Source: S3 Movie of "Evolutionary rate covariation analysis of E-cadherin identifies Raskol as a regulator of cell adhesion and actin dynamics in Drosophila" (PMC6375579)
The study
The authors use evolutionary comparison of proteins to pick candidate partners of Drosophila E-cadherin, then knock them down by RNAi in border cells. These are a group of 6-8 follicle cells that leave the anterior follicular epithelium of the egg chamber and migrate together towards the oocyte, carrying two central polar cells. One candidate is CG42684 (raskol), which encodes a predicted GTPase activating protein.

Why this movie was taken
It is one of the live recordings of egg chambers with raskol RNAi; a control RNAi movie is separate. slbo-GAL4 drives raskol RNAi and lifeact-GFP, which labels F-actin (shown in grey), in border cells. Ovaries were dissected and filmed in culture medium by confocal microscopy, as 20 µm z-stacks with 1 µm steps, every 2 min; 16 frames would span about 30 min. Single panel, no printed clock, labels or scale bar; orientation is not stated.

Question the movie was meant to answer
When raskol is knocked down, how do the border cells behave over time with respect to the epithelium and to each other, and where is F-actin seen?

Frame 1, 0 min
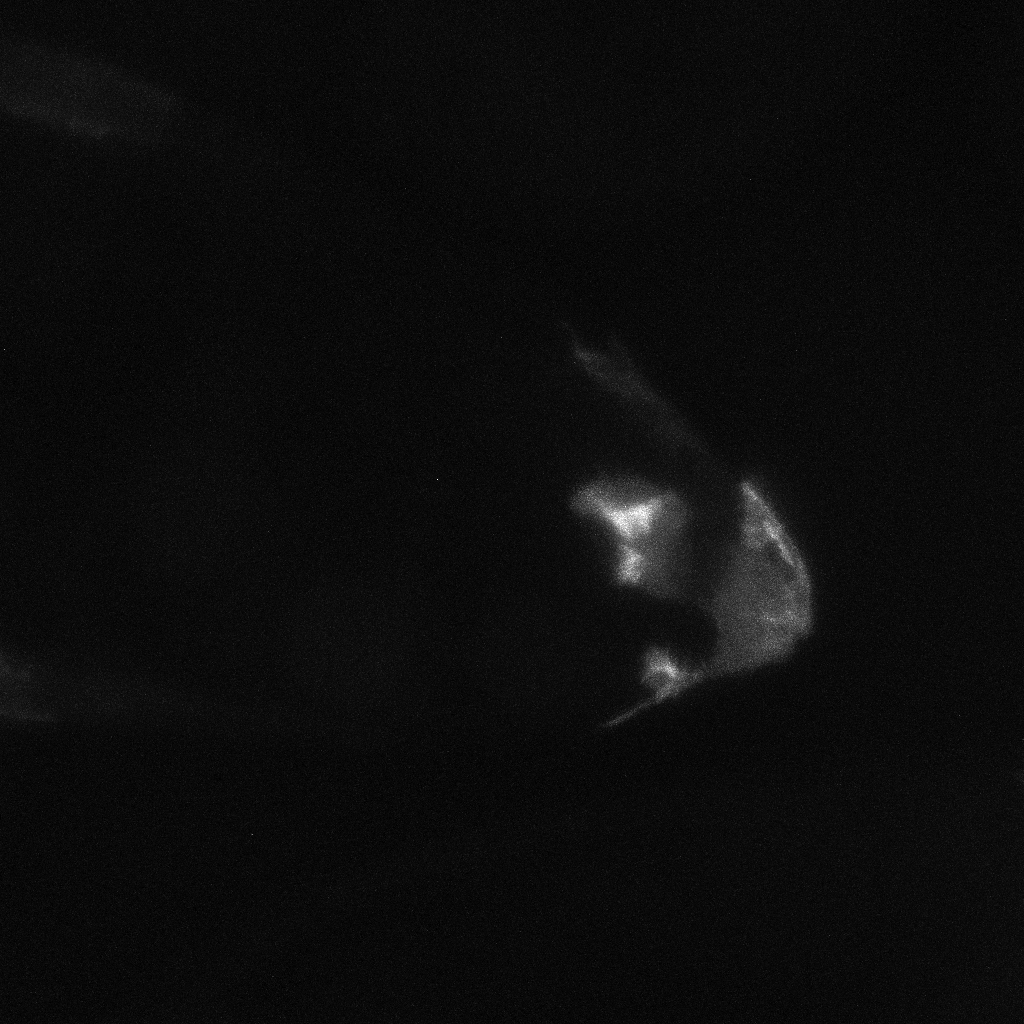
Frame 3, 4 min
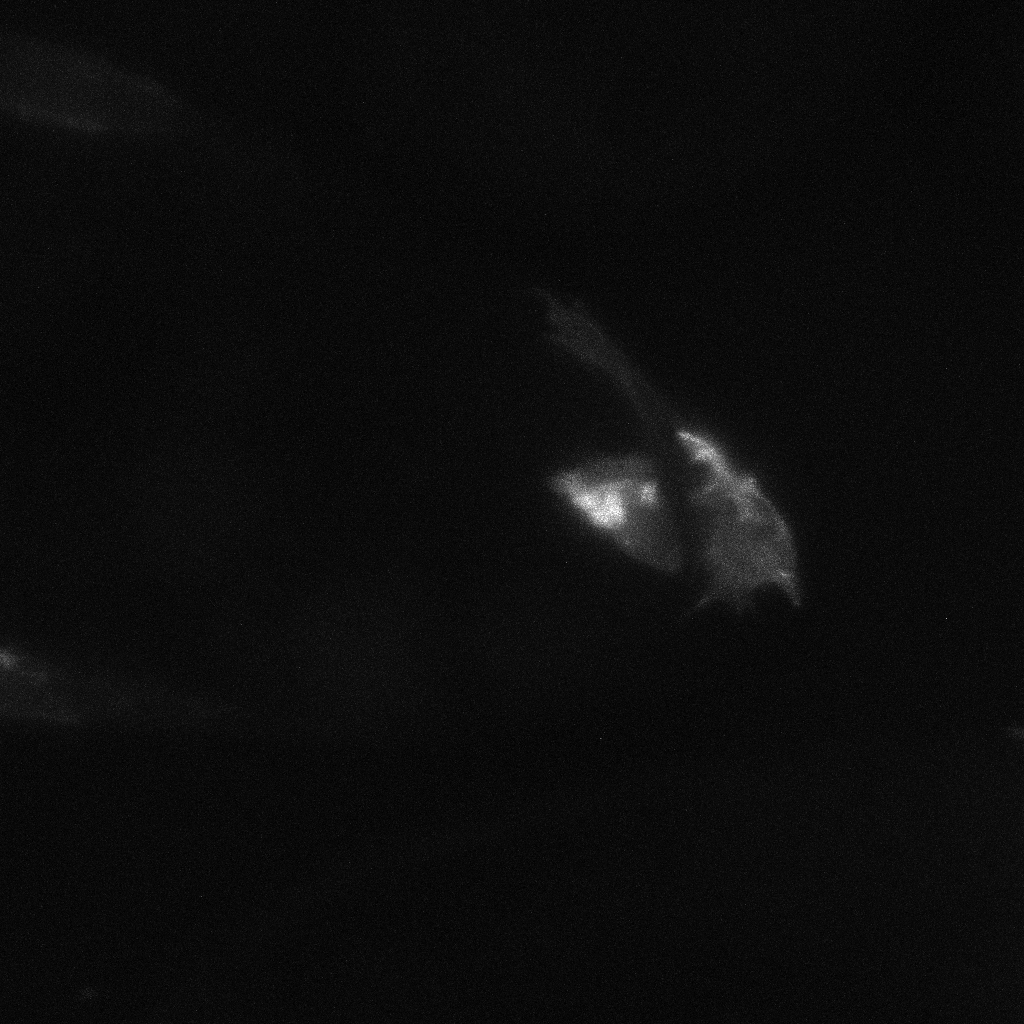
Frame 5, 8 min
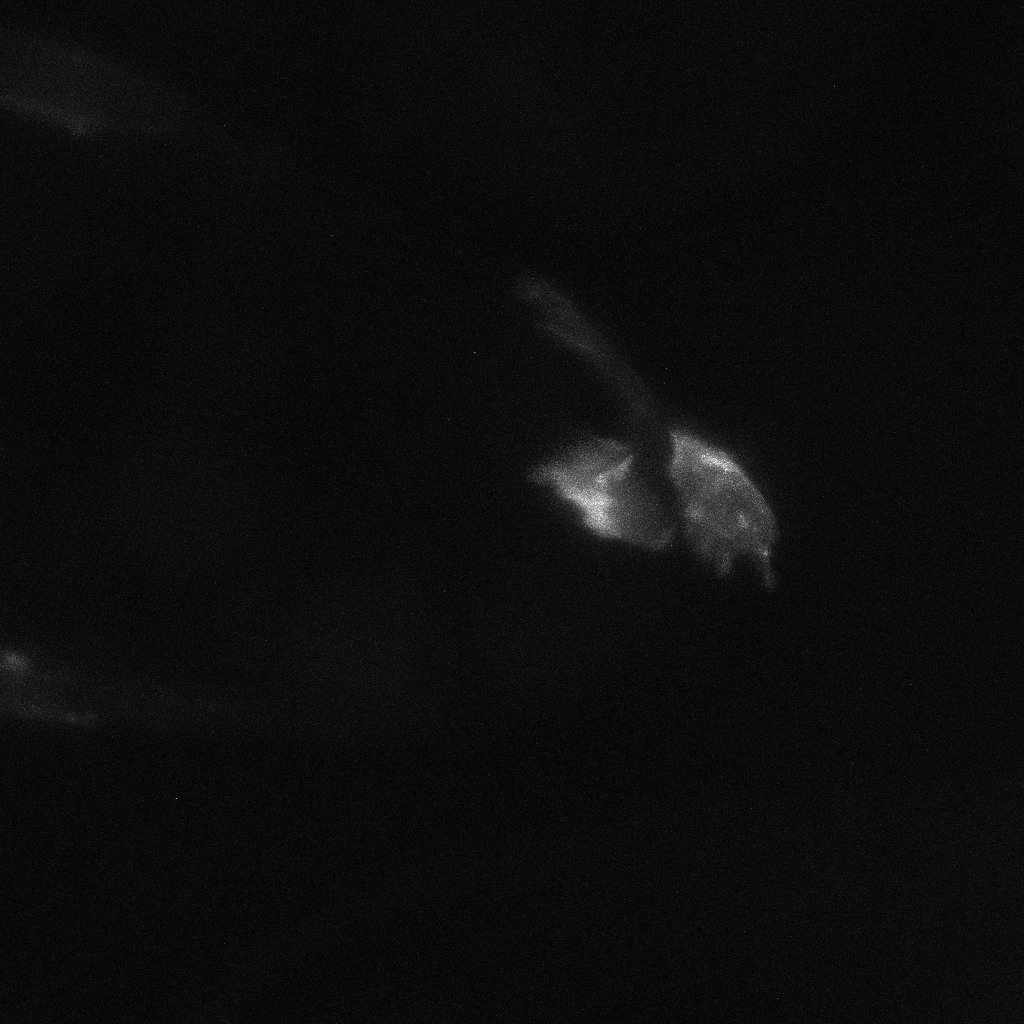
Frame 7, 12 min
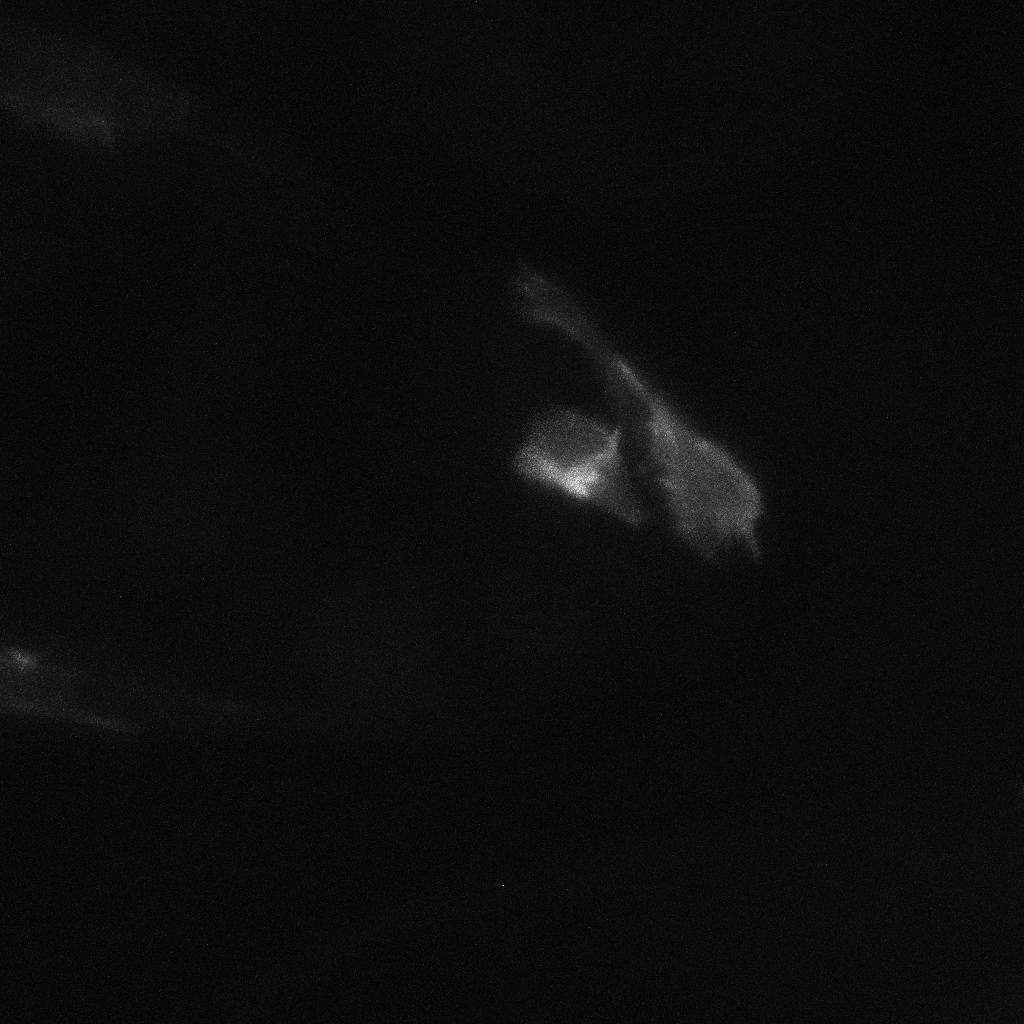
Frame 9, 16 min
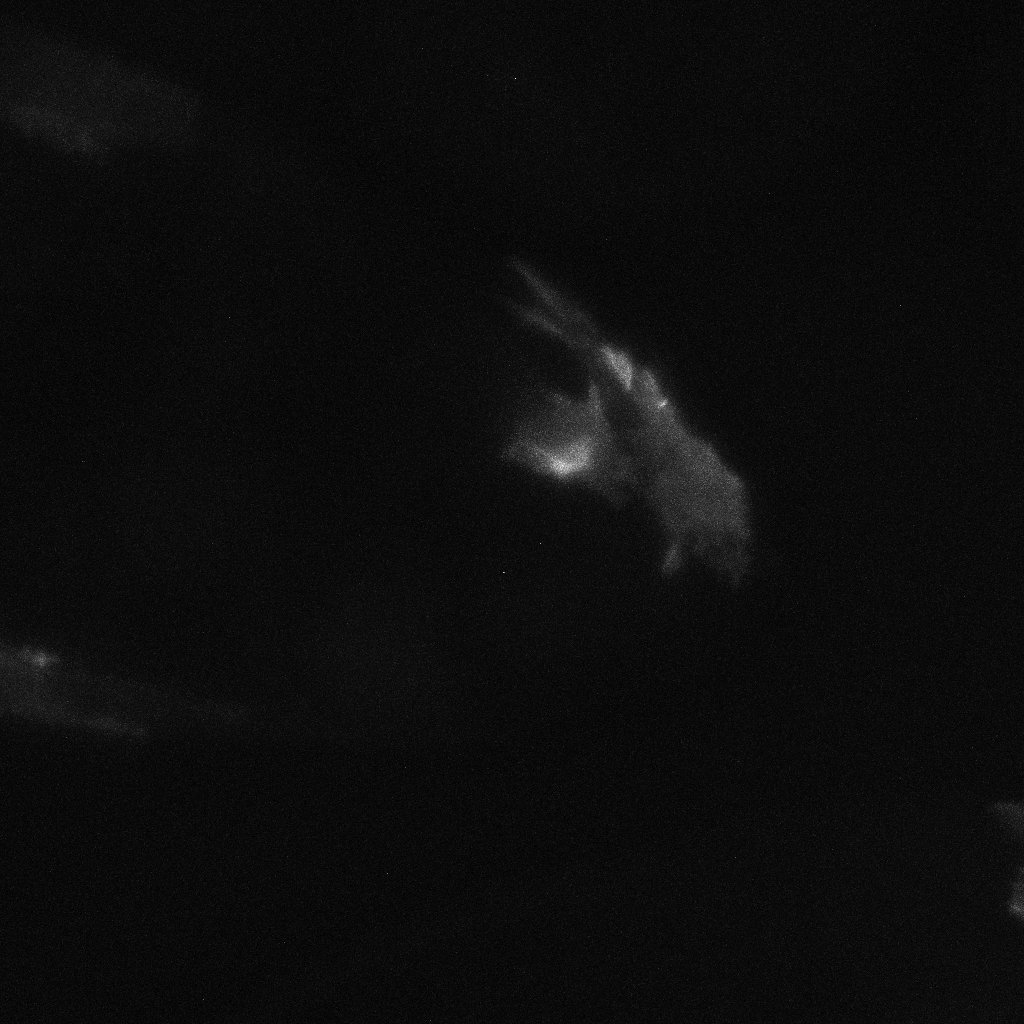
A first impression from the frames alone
The group stays paired with the epithelium, and the initial gap fills in instead of widening. Seen: at 0-14 min a dim band separates the group from the epithelium. From 16 min signal bridges it, from 22 min it is largely filled, and at 24-30 min strands join the two. The group and epithelium shift together and no front extension grows. Known: delamination normally involves a sustained leading extension and loss of contact with neighbouring follicle cells. Inference: raskol loss may leave the group's rear adhesion unreleased, or let it re-engage, so that the apparent gap is not committed detachment. A normal pre-migratory stage, or overlap as the chamber turns, would look similar.

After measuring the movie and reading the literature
Knockdown cell group stays at starting epithelium
In the one fly egg chamber filmed at this stage with raskol knocked down, the border cells stay beside the epithelium for 30 minutes, as the authors report; a dark gap seems to fill in, possibly because the tissue tilts and labelled cells overlap unlabelled ones, and the movie cannot show whether adhesion is involved.

What cannot be tested comes first. There is one chamber at this stage (1 of 1), no stage-matched control (0 of 3 other movies), no z-slices and no marker for membrane, polar cells or E-cadherin. True contact and any role of raskol in the gap are therefore untested.

Border cells normally leave the epithelium by forming a round group, sending out a large front extension and releasing trailing contacts. Here the group does not leave in 30 minutes and grows no front extension. The first reader added that the gap to the outer cells fills instead of widening, and proposed unreleased or restored adhesion.

The filling is real in the image. The dip between the bodies, relative to the dimmer one, is 0.23-0.31 in frames 1-7, 0.39-0.56 from 14 to 28 min and 0.74 at 30 min. The dip itself brightens while the outer sheet dims. A measure without hand-placed points also rises by the end, but is nearly flat through frames 7-13, so the onset is uncertain. Both bodies move together while nurse-cell nuclei barely shift.

I favour overlap in projection as the tip tilts or deforms, about 55%, as inference. A lower labelled lobe disappears by frame 3, one nurse-cell nucleus is lost by the end and another changes, whereas a nucleus in S4 keeps a match of 0.90. The S2 nucleus also falls, and the largest loss here comes after the dip first rises, so this is not decisive. The gap may hold the polar cells: the driver leaves the cluster centre unlabelled, polar cells sit there in the paper's figures, and the control cluster has a dark centre of similar size. Against this, automatic detection found only one small basin in each of three frames, not a pair.

Normal pre-detachment movement remains possible (about 25%): wild-type groups also jiggle while attached, though usually with a front extension. Re-engagement is less likely (about 15%); raskol RNAi lowers E-cadherin at contacts between border cells, but contacts with the epithelium were not measured.

The source paper already presents this movie as a raskol delamination defect, and PMC9519887, which I opened, shows similar failures without front extensions in slbo mutants. What remains is a projected gap filling in one chamber with an ordinary candidate explanation. Stage-matched control and knockdown z-stacks with E-cadherin and a polar-cell marker would settle it. Interest is low.

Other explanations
1. Normal active rearrangement before delamination: about 25%. For: wild-type groups stay attached and jiggle in the 30 min before detachment (PMC9519887). Against: wild type almost always has a front extension then, and none grew here; but the oocyte is out of frame, so stage is unknown and an earlier stage fits.
2. Real re-engagement or unreleased rear adhesion from raskol loss: about 15%. For: strands at 24-30 min, separation 147 to 120 px, authors call it a delamination defect. Against: no detachment was ever shown; CG42684 RNAi lowers DE-cad at border-cell contacts (Fig 4G, n = 72), which does not by itself predict stronger adhesion, though border cell-epithelium contacts were not measured.
3. Bleaching, display or repeated-frame artefact: about 5%. The absolute dip rises while flanks dim; no repeats.
Percentages are judgement, for the main cause of filling.

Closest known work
Nearest opened: PMC6375579 (source): same movie, same failure to delaminate; no gap dynamics in what I read.
PMC9519887 (opened): live imaging of border-cell delamination. slbo mutants fail to leave with no front extension; shg mutants fail with short, brief extensions; wild type jiggles with a front extension. Same: no departure, no extension in 30 min. Differs: raskol not tested, stage set by oocyte length, no gap closing in the parts read.
PMC6375567 (opened): commentary; delamination and S3 not discussed in passages read.
PMC7200163 (Pp1, abstract only): cadherin-dependent cohesion; different gene.
Left as new: only the projected gap filling in one chamber, which has an ordinary possible explanation.

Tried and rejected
First registration script failed on a library argument. Wall templates slid along edges or hit the 80-px limit, so nuclei were used. Any-path saddle was noisy (15 to 37) because it follows the upper strand. Hole detection did not find a polar-cell pair. Endpoint-free hull measure agrees on late filling but is nearly flat through frames 7-13 and is affected early by the lost lower lobe. Nucleus B tracking jumped in frames 15-16, read as lost. Searches on egg-chamber drift and pull-back or re-attachment found nothing close.

